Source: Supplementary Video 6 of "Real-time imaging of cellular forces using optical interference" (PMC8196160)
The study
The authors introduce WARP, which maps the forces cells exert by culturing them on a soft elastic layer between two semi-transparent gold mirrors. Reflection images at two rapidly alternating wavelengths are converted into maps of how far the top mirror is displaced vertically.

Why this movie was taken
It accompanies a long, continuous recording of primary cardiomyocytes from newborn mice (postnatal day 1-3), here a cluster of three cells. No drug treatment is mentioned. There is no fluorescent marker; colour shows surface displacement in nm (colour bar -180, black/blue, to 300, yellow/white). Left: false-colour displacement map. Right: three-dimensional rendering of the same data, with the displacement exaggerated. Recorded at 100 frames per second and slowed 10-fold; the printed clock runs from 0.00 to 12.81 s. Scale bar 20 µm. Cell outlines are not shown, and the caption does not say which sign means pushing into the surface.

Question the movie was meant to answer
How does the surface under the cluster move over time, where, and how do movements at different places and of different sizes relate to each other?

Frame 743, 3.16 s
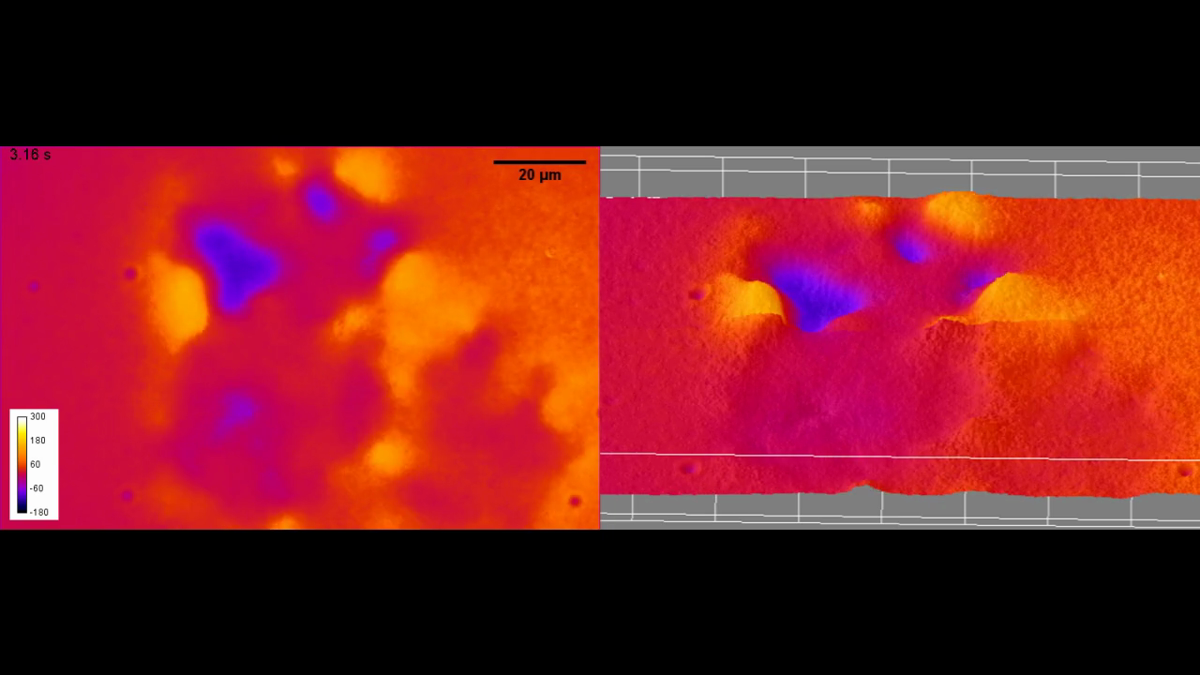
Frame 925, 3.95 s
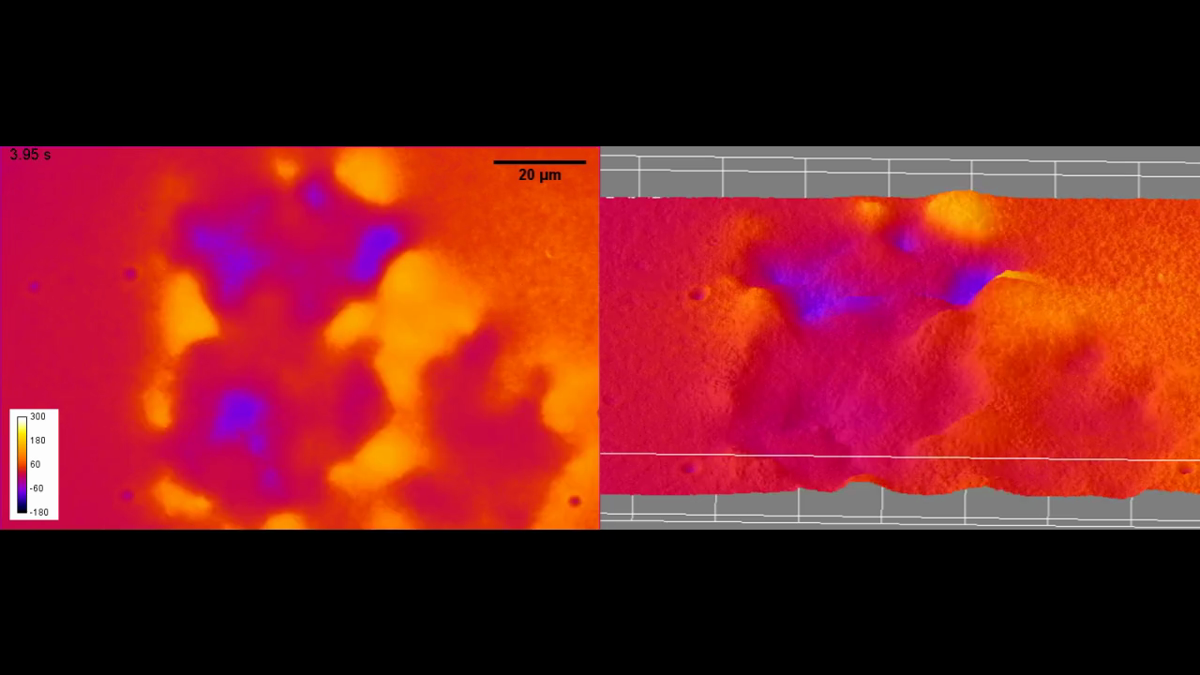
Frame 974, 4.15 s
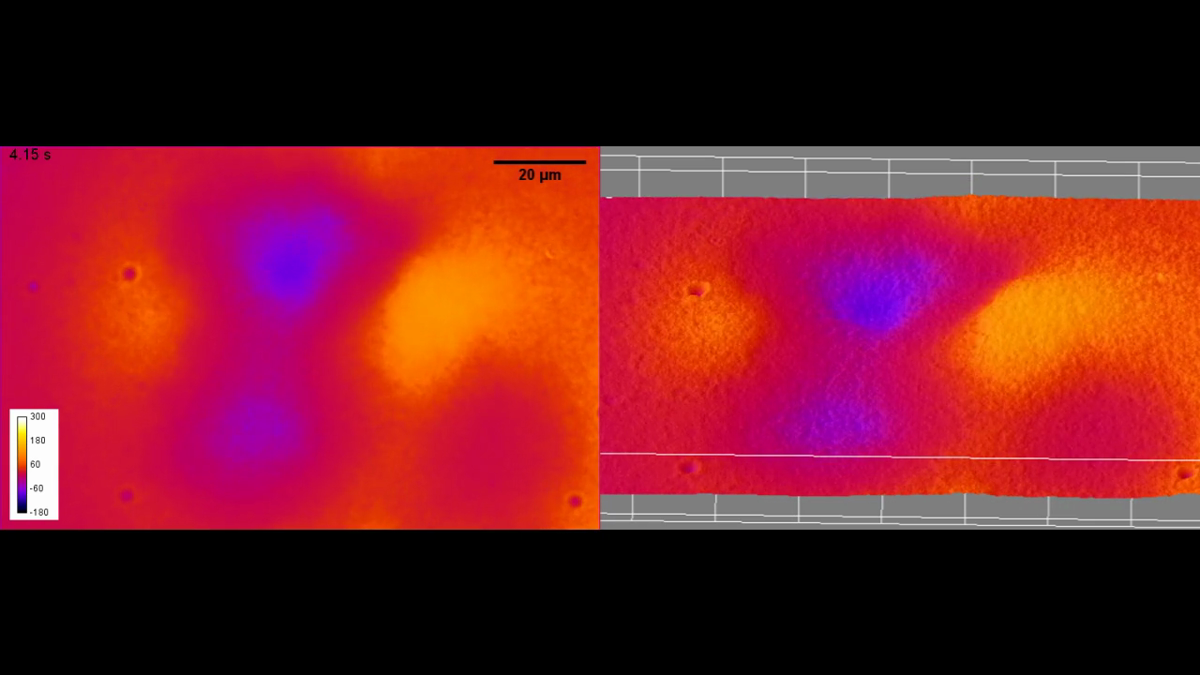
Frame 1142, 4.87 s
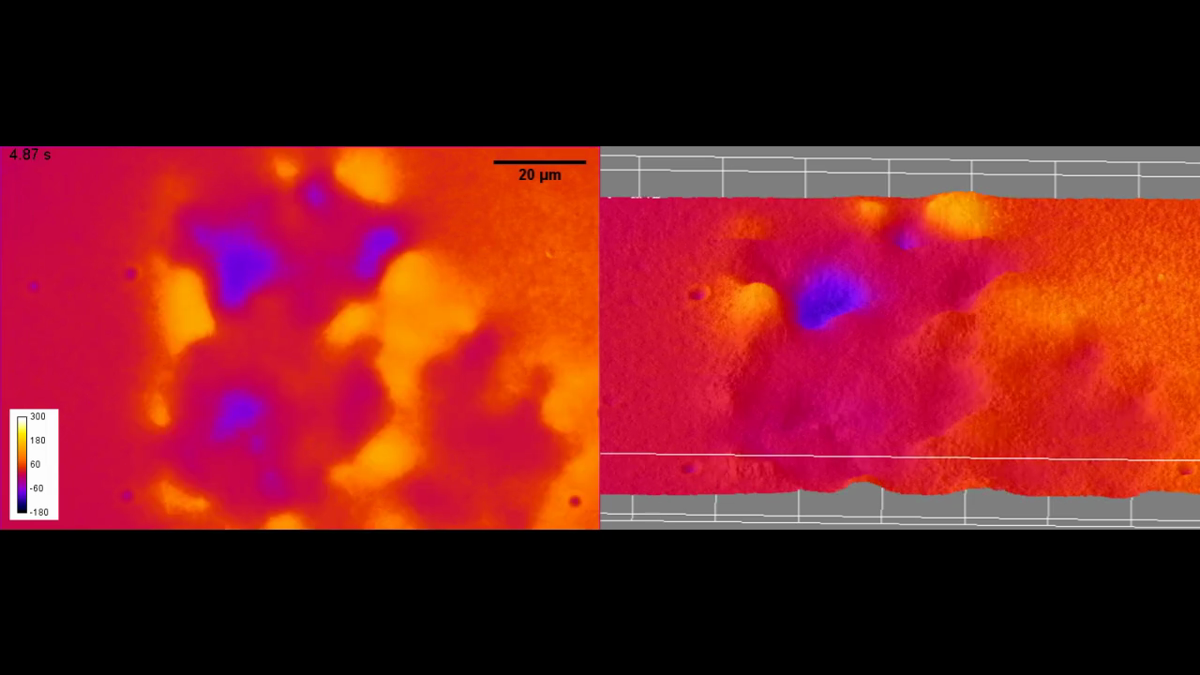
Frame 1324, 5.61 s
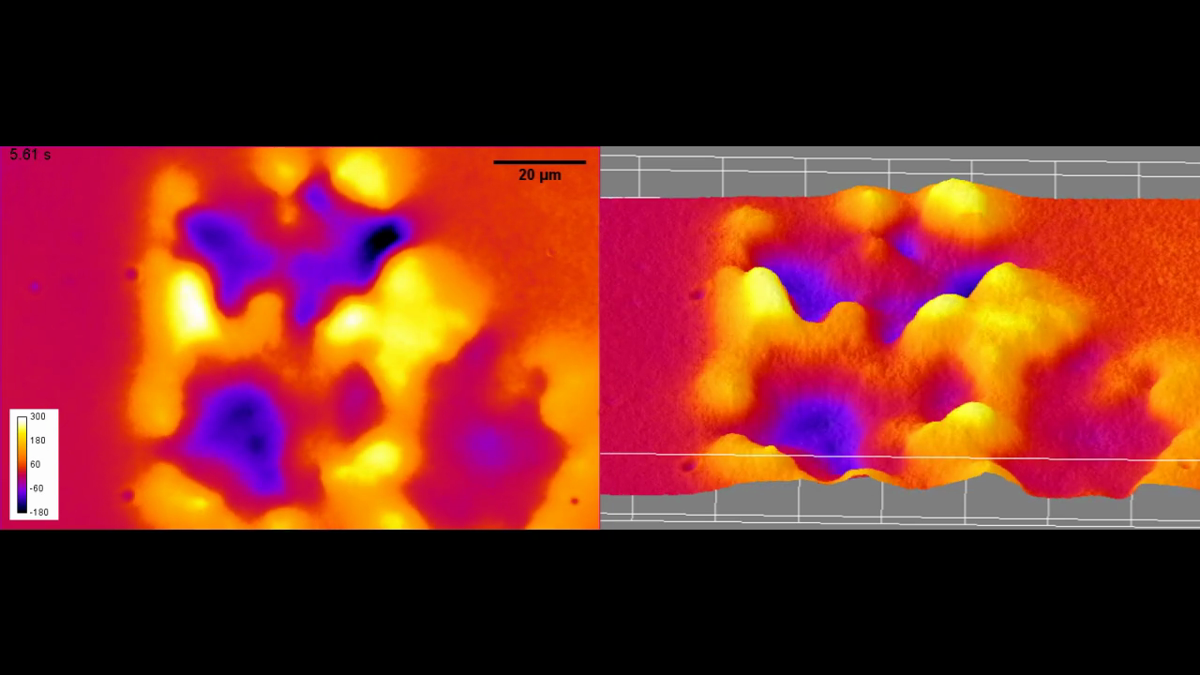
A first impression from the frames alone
Many confined contractions come about 0.4-0.6 s after a beat, near the longer intervals of the fast rhythm. Parts of cells contract alone at about 3.77, 4.49, 5.51, 6.12, 6.70, 7.82, 10.40 and 12.44 s. The preceding beat peaks are near 3.23, 4.01, 4.93, 5.64, 6.28, 7.40, 10.09 and 12.02 s, giving delays of about 0.54, 0.48, 0.58, 0.48, 0.42, 0.42, 0.31 and 0.42 s. Early in the movie, full beats follow one another at 0.3-0.5 s. During slow beating a local event may thus still occur on roughly the old schedule but fail to excite the cluster. The rate would then depend on whether a local oscillator captures the cluster as well as on the oscillator's own period. Refilling and release by the sarcoplasmic reticulum is a plausible clock. Exceptions exist: about 0.2 s after 2.24 s in the lower basin, extra events at 8.13 and 8.23 s, and none noticed after 8.63 s until about 10 s.

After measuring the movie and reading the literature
Heart-cell twitch spot: sometimes starts beat, sometimes fails
In one film of a three-cell heart-cell cluster, small spots twitch alone between beats at widely varying delays; one spot moved 70-100 ms before 15 of 27 cluster beats (only 3 of 11 in the later part of the film), and clearly twitched three times with no beat following soon after.

What could not be tested comes first: this film has no calcium, voltage or drug record, and neither of the two other cardiomyocyte films shows the effect (Video 4: no dips in 8.7 s; Video 5: too short and filtered). Everything below is from one cluster.

Small parts of it really do contract alone. Converting colour to height recovers 8 of 8 listed events, 22-86 nm deep, at recurring places: left arm (A), upper-right arm (B), lower basin (C). Three control regions show none. The film runs to 20.38 s, so its later part served as unseen data.

The claimed delay does not hold up over all events. Isolated events come 0.24-0.95 s after a beat; 7 of 21 fall at 0.4-0.6 s, against 22-27% expected from random timing (p=0.15-0.32), and 2 of 9 in the unseen part. Only the five left-arm events look concentrated (0.24-0.44 s, p about 0.02-0.03, uncorrected for several tests). Three listed events come 0.10 s before a full beat and one 0.20 s before, so they are poor examples of failure.

That points to another pattern. Site A starts moving 68-102 ms before the cluster crosses threshold in 15 of 27 beats; 15 of 19 testable A events fall in that slot against 3.9 expected. Against it: the lead falls from 12 of 16 beats to 3 of 11 later, the site was chosen after viewing, and 10 of the 15 leads run straight into the beat, so they may be its first visible part. For it: at 8.49 and 12.43 s A has begun relaxing before the cluster rises, and at 6.69, 7.81 and 10.39 s A contracts with no beat for 0.68-0.95 s. A focus that sometimes captures the cluster is plausible, not shown. A fixed old-rhythm clock is not supported: leads come at 0.20-1.36 s, and two of the five longest cycles contain no isolated A event.

Calcium release from internal stores is the likely cause, by inference from size, brevity and movement of roughly 95-140 um/s in two events.

The paper mentions micro-contractions in this very cell and attributes micro-contractions generally to SPOC; the parts read give no timing, sites or relation to beat onset. Figs 4 and 5 were viewed; Supplementary Fig. 16 could not be. Nearest known: spontaneous contractions at 310 and 578 ms after a twitch in rat trabeculae, able to trigger beats; also theory and sinoatrial cells. This is a new case of a known kind. The lead analysis should be rerun on the 1-hour, 100 fps raw maps.

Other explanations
1. Delay clustering by chance and limited observation: beats end most diastoles, so few late delays can be seen. Fits all sites pooled (7 of 21, p=0.15-0.32). About 65% for the 0.4-0.6 s pattern.
2. Refractory period followed by random release (no clock): fits late quiet, early start and broad B delays; predicted by PMC3656860. About 30%; cannot be separated from rival 1 with 21 events.
3. For the lead: A is simply the fastest part of a normal beat. Fits the 10 of 15 leads that run into the beat; the random-timing test does not exclude it. Against: 3 clean failures, 2 clear recoveries before a beat, and beats without an A lead (11.99, 13.11, 13.62, 18.41 s). About 35%.
4. SPOC, the authors' reading: explains nm movement without a calcium rise, but single twitches here reach 70-100 nm and the authors give <30 nm. Not excluded. About 15%.
5. WARP fringe jump, video or colour artefact: fixed cell sites, some with an adjacent upward lobe, absent from three control regions and SV4. About 2%.

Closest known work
Nearest: PMC6062622 (opened at keywords): rat trabeculae with isoproterenol and caffeine; spontaneous contractions after a stimulated twitch show a refractory gap, then latencies of 310, 578 and 702 ms, and calcium release can trigger action potentials. Same: delay after a beat and local release becoming a beat. Differs: drugs, pacing, tissue.
PMC3695077 (opened at keywords): rabbit sinoatrial cells; local calcium releases of about 7 um and 44 ms whose period predicts the next beat. Differs: pacemaker cells, calcium rather than force.
PMC3656860 (opened at keywords): theory; refractory period plus Poisson timing of release.
PMC9541716 (opened at keywords): beat variability in murine cultures and calcium clock; no local contractions found in the passages read.
PMC9780451, PMC13174630 (abstract only): subthreshold signals in non-firing sinoatrial cells.
Left as new: only the mechanical, label-free case in one neonatal mouse cluster, with one site both leading some beats and contracting alone.

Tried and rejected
A before/after temporal filter was dominated by relaxation and upstrokes, so decay fits and a rise-and-fall detector were used. The 0.4-0.6 s window did not survive counting all events or the unseen film part. 'Each long cycle hides a failed A event' was rejected (1.46 and 1.32 s cycles). One centroid run for 12.43 s was spoiled by the next beat and discarded. First SV4 scan gave dips to -42 nm because its quiet mask touched upstrokes; with a stricter mask none remained. Detections within 0.2 s of a peak were excluded, including an A dip at 16.95 s. The random-timing test for A was not corrected for choosing the site by eye. Sampling is 34 ms, about a third of the recorded rate.

